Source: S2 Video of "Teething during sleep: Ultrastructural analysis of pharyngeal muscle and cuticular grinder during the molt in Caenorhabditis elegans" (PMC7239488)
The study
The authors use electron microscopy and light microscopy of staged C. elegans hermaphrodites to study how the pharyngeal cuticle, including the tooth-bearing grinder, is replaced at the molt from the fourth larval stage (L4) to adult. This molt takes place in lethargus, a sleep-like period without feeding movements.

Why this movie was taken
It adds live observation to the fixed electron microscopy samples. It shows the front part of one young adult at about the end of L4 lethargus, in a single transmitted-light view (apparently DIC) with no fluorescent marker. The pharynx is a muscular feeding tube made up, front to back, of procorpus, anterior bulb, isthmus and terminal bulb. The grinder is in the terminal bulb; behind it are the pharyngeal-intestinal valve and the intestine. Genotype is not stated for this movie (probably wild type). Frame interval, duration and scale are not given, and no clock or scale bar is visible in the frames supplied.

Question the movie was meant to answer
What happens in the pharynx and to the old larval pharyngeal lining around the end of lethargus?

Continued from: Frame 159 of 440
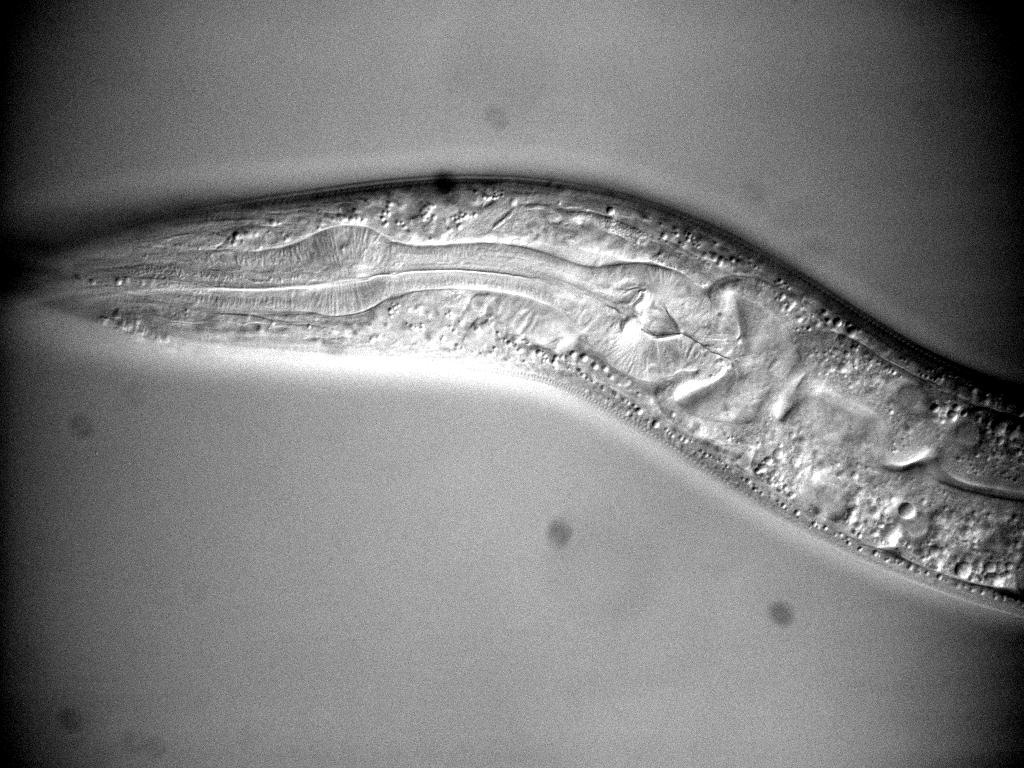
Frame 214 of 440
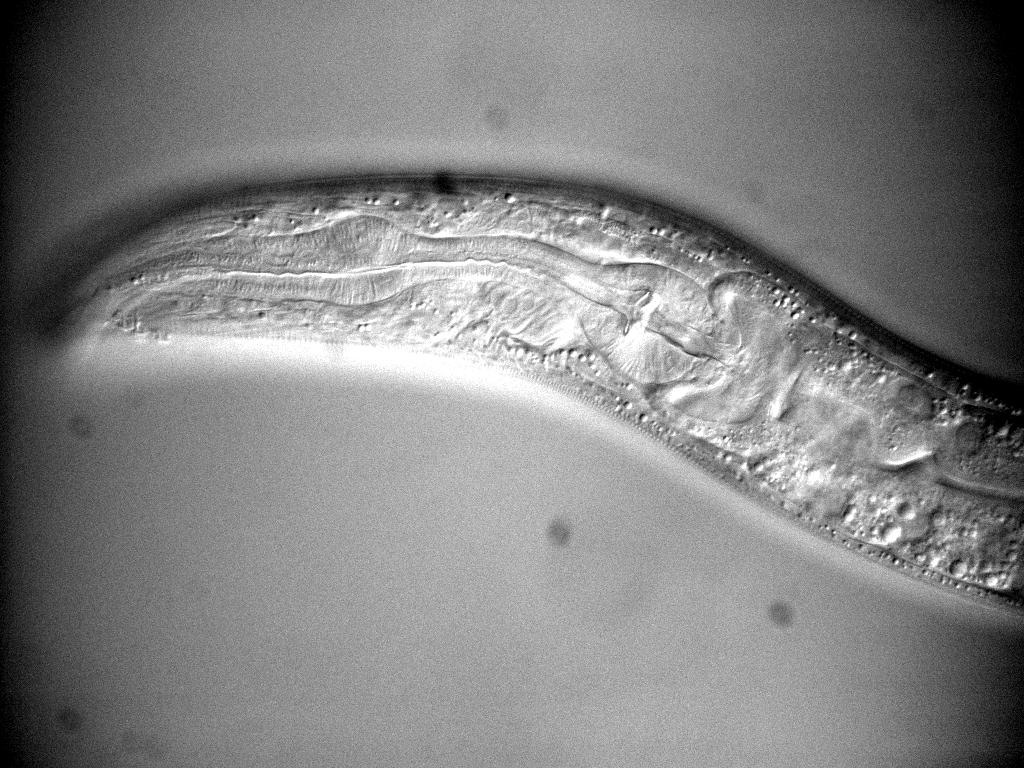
The worm's head is now swinging from side to side, so the body-wall muscles as well as the pharynx are active. The head tilts slightly to one side at frame 177, bends the other way at 196, straightens by 205 and is strongly curved back toward the first side at 214. The body from the terminal bulb backward barely moves. The outline itself bends, so this is not a focus effect, and the smaller tilts near frames 117-126 were probably early movements of the same kind. Such bending fits arousal from lethargus and could help loosen the old cuticle, but no separation is visible.

The terminal bulb beats all through this bout. After the contraction that began at frame 158 ends at 162, it contracts at frames 172-174, 186-188, 200-202 and 211-213, still about every 11-14 frames. The backward wave in the rear isthmus follows each release, and at frame 214 the lumen behind the grinder is open toward the valve as that movement ends. The corpus lumen stays narrow, without feeding pumps. Head bending therefore neither stops the bulb nor brings in the corpus.

During the final bend, the anterior bulb shifts toward the terminal bulb and the isthmus lining becomes wavy, probably slackened by this shortening as well as by bulb relaxation.

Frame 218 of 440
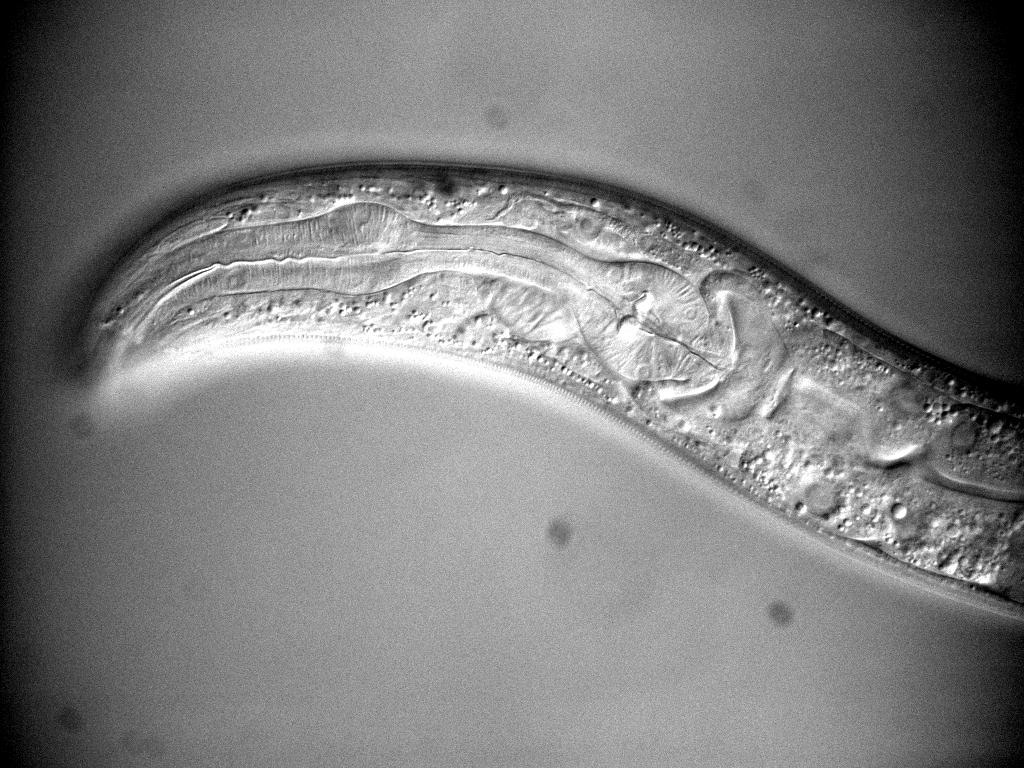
The worm's head keeps bending the way it was already going at frame 214, so body-wall muscle on the inner side of the curve is probably still shortening. The head tip curls further inward, mostly between frames 215 and 216, and the bend is then held with little change. The procorpus follows passively, which shows how flexible this part of the feeding tube is.

The terminal bulb finishes relaxing: the narrow gap left behind the grinder at frame 214 is a thin line by 218, with no new beat. The corpus lumen is not pulled open either.

In the procorpus, the lining is finely crinkled behind the curve and splits into two close lines within it from frame 216. Compression by bending could buckle a loosening lining, and the paired lines could be an old cuticle lifting from the new one. However, focus shifted at the same step, bringing muscle nuclei into view, so these may equally be two edges of the three-sided lumen. Detachment is therefore possible here but not shown.

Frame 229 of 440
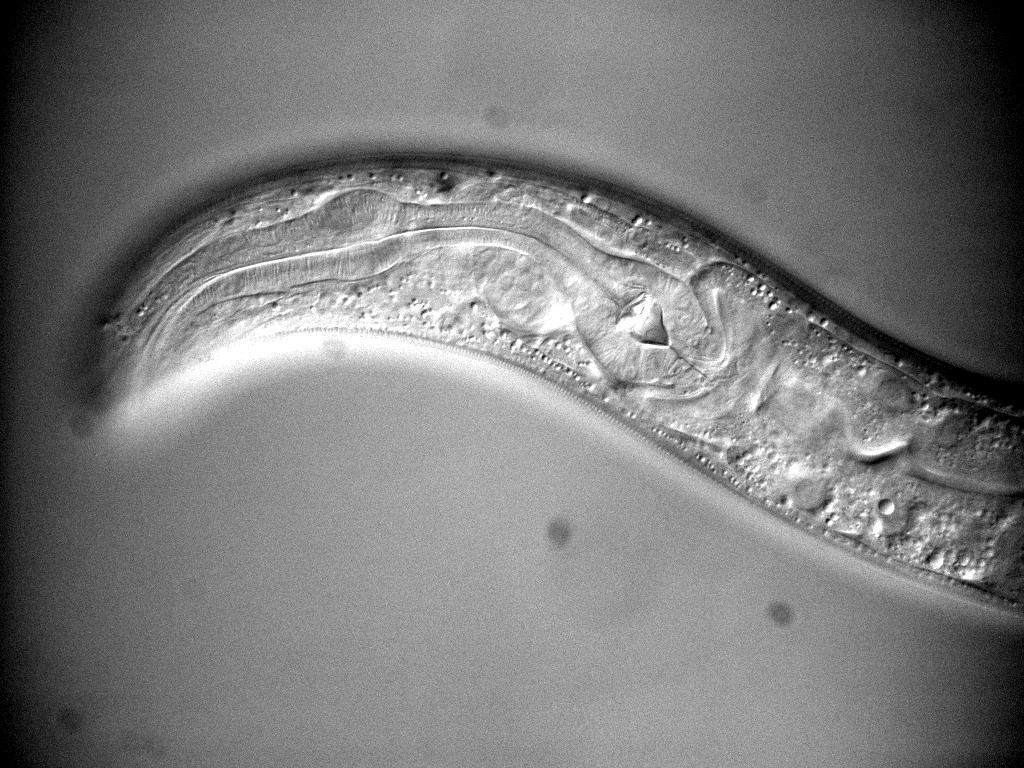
The terminal bulb contracts again, about 17 frames after the last beat, a little later than usual. Between frames 227 and 229 its radial muscle pulls the lumen behind the grinder into a broad triangle, while the corpus lumen stays narrow. A slim gap was present there from frame 221 to 227 without growing. It appeared with a focal shift, so it is probably the resting shape of the lumen at that depth.

As the bulb contracts, the crinkled lining of the procorpus becomes a smooth curve, as does the isthmus lining. The head remains bent, so my explanation that bending alone buckled it looks incomplete. Probably the bulb pulls on the lining, and the tension carries forward as far as the procorpus, which a loosened lining would allow. A small focus change or roll at the same step could contribute.

The paired lines are gone by frame 222 with the focal shift, which favours two lumen edges over lifting cuticle. No detachment is visible.

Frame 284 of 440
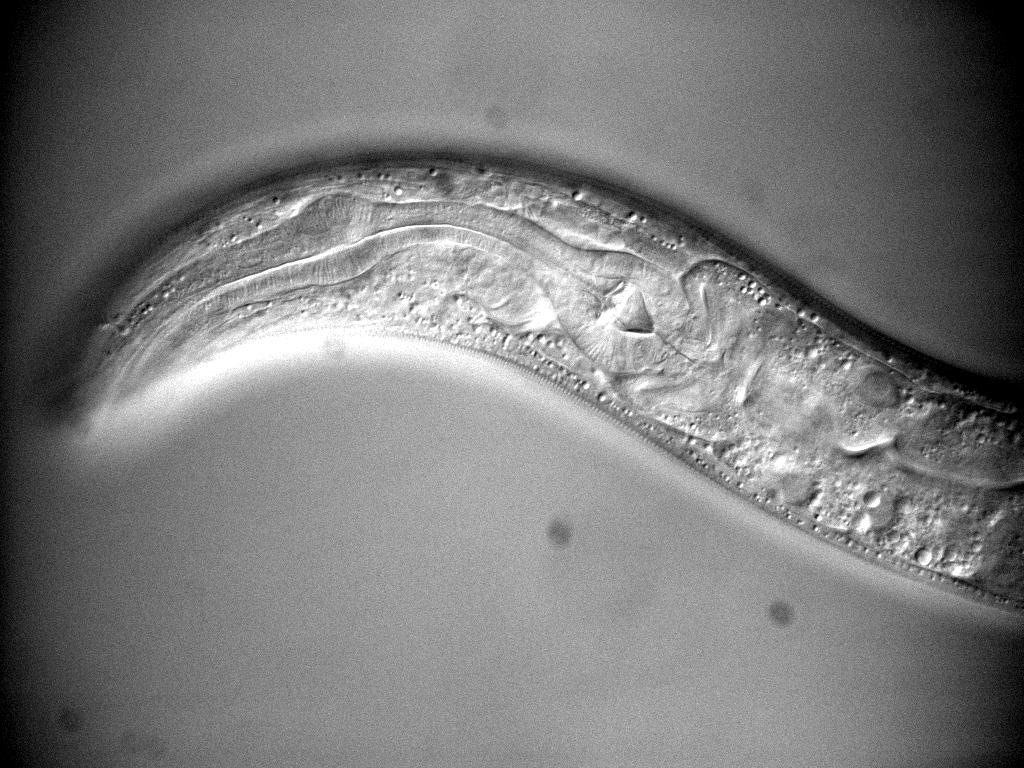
The terminal bulb beats on, and the lining in front of it slackens and tightens in step. After the contraction of frames 228-230, the bulb muscle contracts at frames 241-243, 253-256 and 270-273, and is contracting again at 284. Each time it pulls the space behind the grinder into a triangle, and between beats only a slim gap remains. The procorpus lining is crinkled between beats, as at frames 236, 248, 262 and 278, and becomes a smooth curve during contractions, as at 242, 272 and 284.

Meanwhile body-wall muscles swing the head partly straight by frames 247-257 and back into the bend by 266. The crinkles come and go with the bulb in both postures, which weakens bending as their cause.

Probably the lining has loosened in the procorpus but remains anchored at the grinder, so each contraction draws it taut. A weak corpus contraction too small to open the lumen could also smooth it. When the bulb lets go, the rear isthmus again opens briefly, as at frames 231-233 and 256-257, so the backward wave continues as well. No lining has visibly broken or left.

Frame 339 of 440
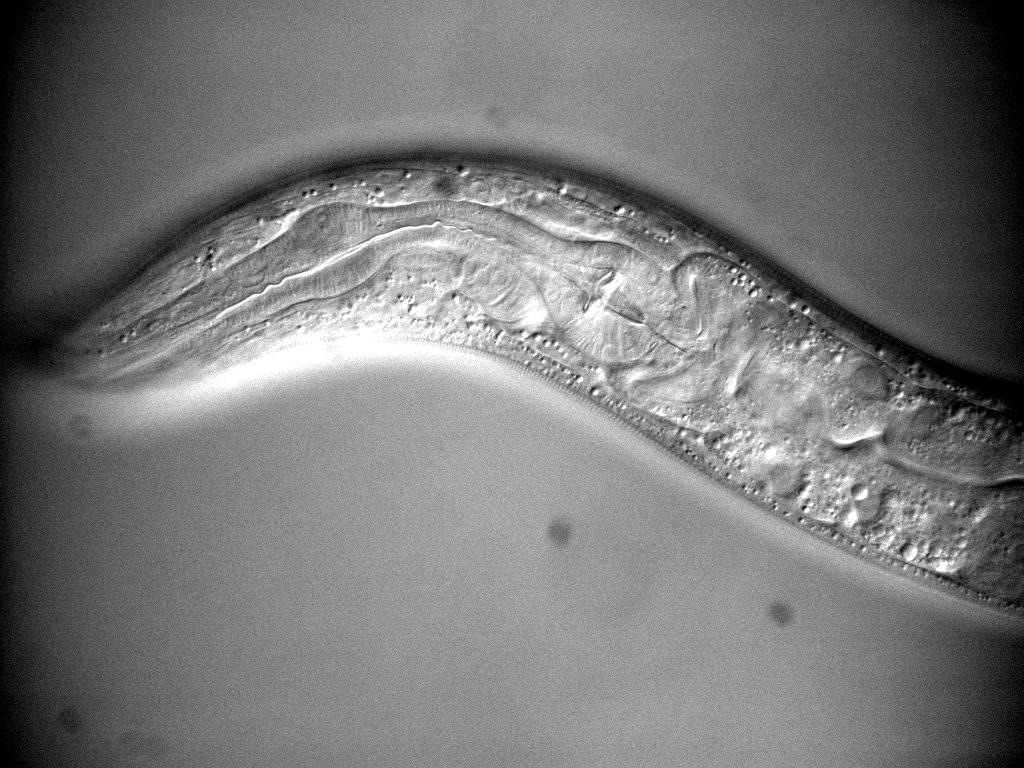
The old lining, or the new one, is probably being drawn tight with each terminal bulb contraction and left slack between them. The beat that opened the lumen at frame 284 is over by 287, and the bulb muscle contracts again at frames 298-301, 315-317 and 329-332, about every 14-17 frames. The procorpus lining loses its crinkles while the bulb is open and shows them again as soon as it closes, for example at frames 287, 302 and 339. The isthmus lining behaves in the same way.

From 284 to 330 the head keeps its bend and the focus hardly changes, which makes posture or focal depth unlikely causes. The procorpus's outer edge stays smooth while its lining crinkles, so the lining has slack relative to the muscle. It may have loosened, or a new lining may have been made with spare length. Weak corpus contraction remains possible, although its lumen never visibly opens.

Between 330 and 339 body-wall muscles swing the head partly straight, so movement continues in bouts. No lining has visibly broken or left.

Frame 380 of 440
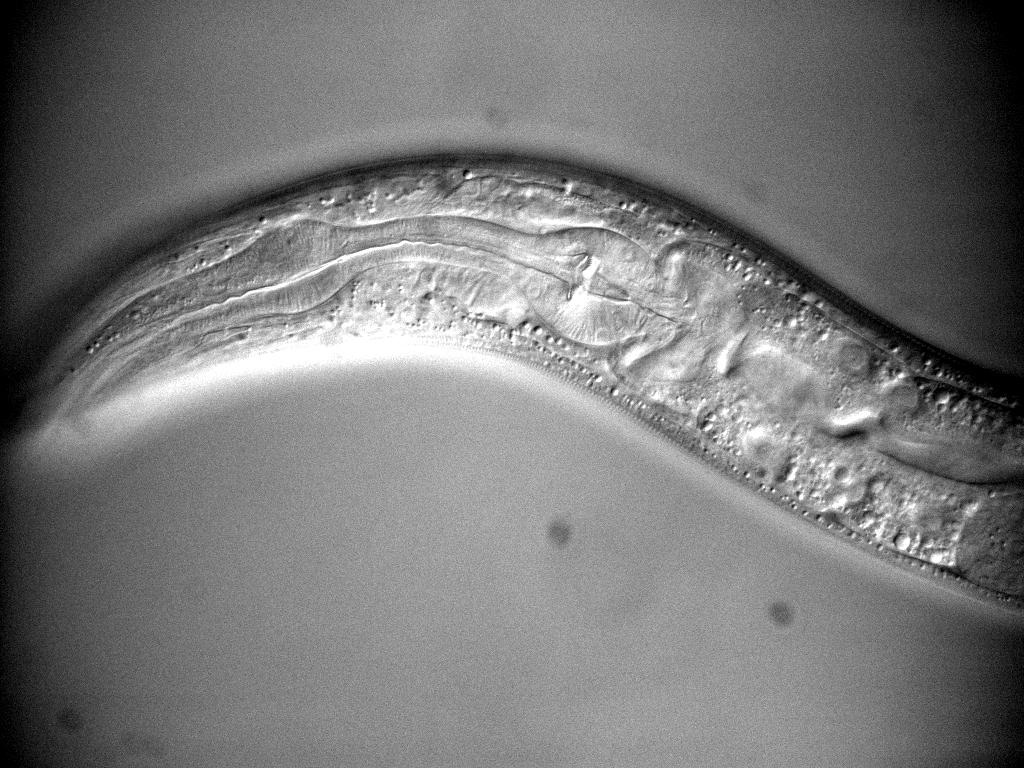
Body-wall muscle drives another bout of head bending while the terminal bulb goes on beating. The head finishes straightening by about frame 345, then curls back toward the inner side of the bend, quickly until about 364 and more slowly through 380. The pharynx follows passively.

The bulb muscle contracts at frames 342-344, 354-356 and 374-376. The last interval, about 20 frames, is longer than usual, so the rhythm is slowing or has skipped. Each release is followed by the backward wave in the rear isthmus, seen very clearly at frames 377-379. The lining smooths during the contractions, as at 354-355, and waviness returns afterwards. From about frame 350 the crinkles between beats look shallower, so posture or a focal shift may also affect how much slack shows.

At the end of this stretch the gut lumen begins to fill from behind. The space farthest back in view, a closed line until frame 377, opens by 378, and the next one forward becomes smooth and rounded by 380. The chamber beside the valve is still folded. The corpus lumen stays narrow, and no lining has visibly broken or left.

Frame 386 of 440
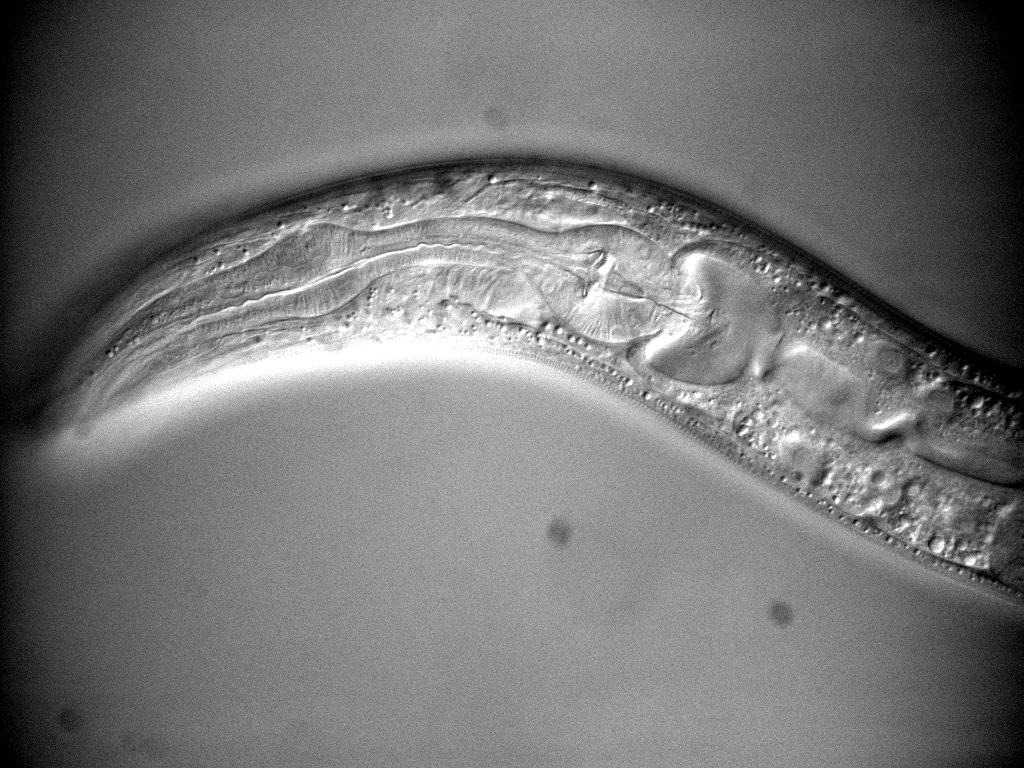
The front of the intestine is filling: just behind the pharyngeal-intestinal valve, its lumen swells from a folded space at frames 380-381 into a smooth, rounded chamber wrapped around the valve by 386, mostly after frame 382. The spaces farther back opened a few frames earlier, so the filling has travelled from rear to front. The gut behind shifts tailward about two and a half times as far as the terminal bulb, so the region between them also lengthens. The neighbouring granules move with the tissue and stay recognisable, making focus alone an unlikely explanation.

The last terminal bulb contraction ended at frame 376 and none occurs here, so swallowing is unlikely to be the source; it would also fill the chamber by the valve first. More probably, body-wall muscle farther back is squeezing gut fluid forward. In feeding worms, the posterior body contraction that begins the defecation cycle does this. Defecation is suspended in L4 lethargus (PMC4657007), so its return would fit arousal. The tail is out of view, so ordinary body movement remains possible.

The procorpus and isthmus lining is crinkled while the bulb is relaxed. Fine texture beside the valve, seen from about frame 385, cannot be identified as shed lining.

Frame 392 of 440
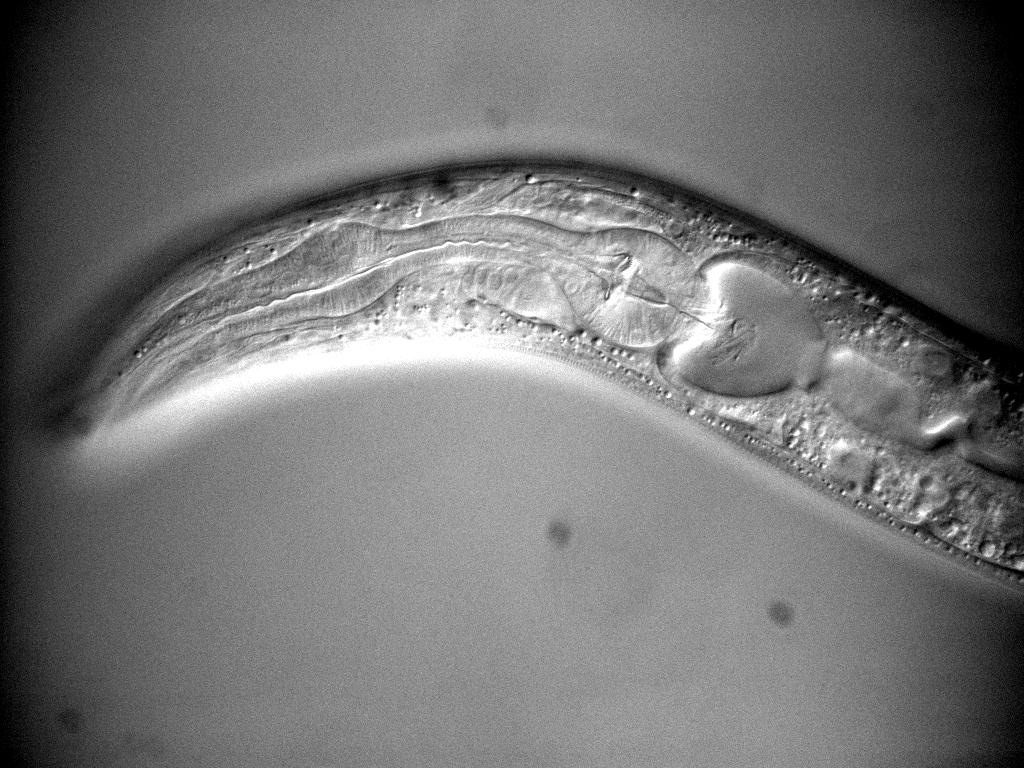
The front of the intestine keeps filling, and the tissue behind it keeps drawing tailward. Its chamber behind the valve lengthens steadily and bulges forward around the valve on both sides. The neck behind it and the granular gut cells shift tailward about twice as far as the terminal bulb, while the body wall and head follow, so muscle farther back is probably still shortening the worm and squeezing fluid forward. This strengthens the comparison with a posterior body contraction, although backward crawling would also pull the front tailward, and no muscle contraction behind the frame can be seen.

The terminal bulb makes no visible beat, and the lining ahead of it remains crinkled, so pumping is not filling the chamber.

A small tangle of fine, crossing fibres now stands out in the chamber just behind the valve, keeping roughly its distance from the valve. It could be swallowed shreds of old lining held there, but also lining trailing from the valve or folds of the gut surface; its passage through the valve was not seen.

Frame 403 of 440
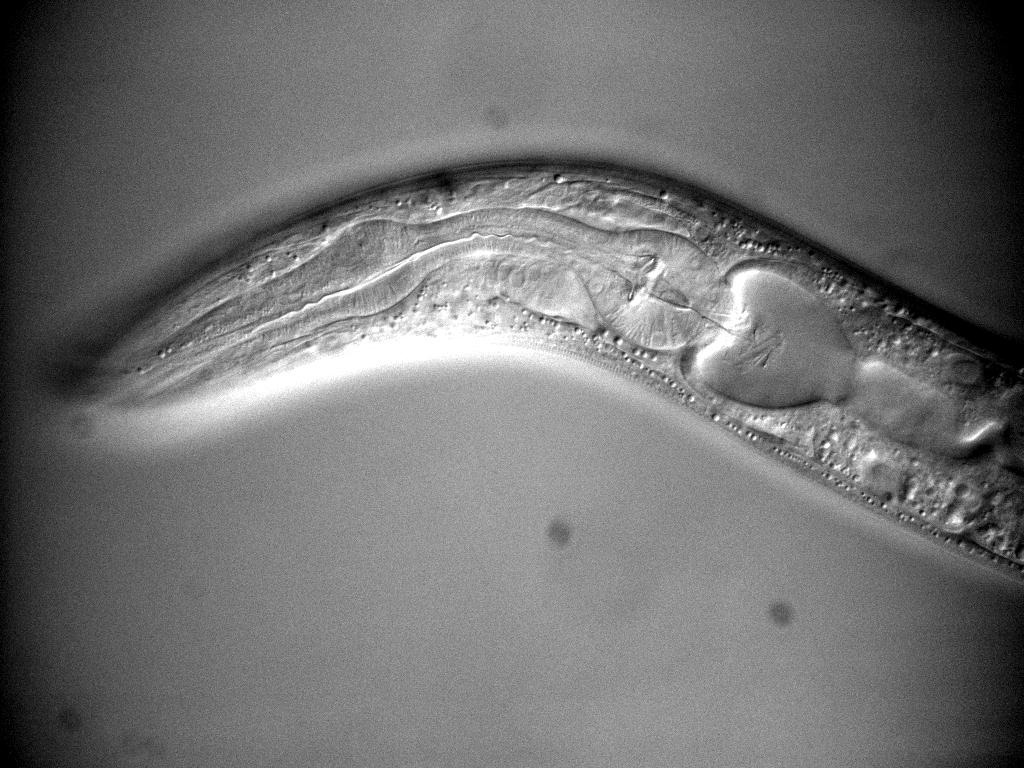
The terminal bulb makes one full contraction, and the lining ahead of it tightens and slackens with it. The bulb is relaxed through frame 395. At 396-398 its radial muscle holds the lumen behind the grinder open as a triangle, and by 399 it is closed again. This beat begins 22 frames after the previous one, the longest gap seen, and the gap covers the whole time in which the gut filled. As the bulb closes, the rear isthmus opens at frames 399-400, so the backward wave has also persisted. The crinkled isthmus and procorpus lining smooths only while the bulb is open. The head bend and focus hold during the beat, so this strengthens the case for a slack lining pulled from the bulb. The corpus lumen stays narrow.

The front intestinal chamber has nearly stopped filling. Until about frame 398 the gut still shifts tailward somewhat farther than the bulb; after that both move little. The chamber stays full, with no sign yet of an anterior squeeze emptying it.

The fibre tangle stays near the valve, though its strands change their crossing pattern slightly. This suggests slender, flexible pieces, possibly shed lining, but a slight change in viewing depth could also reveal different strands. None is seen passing the valve.

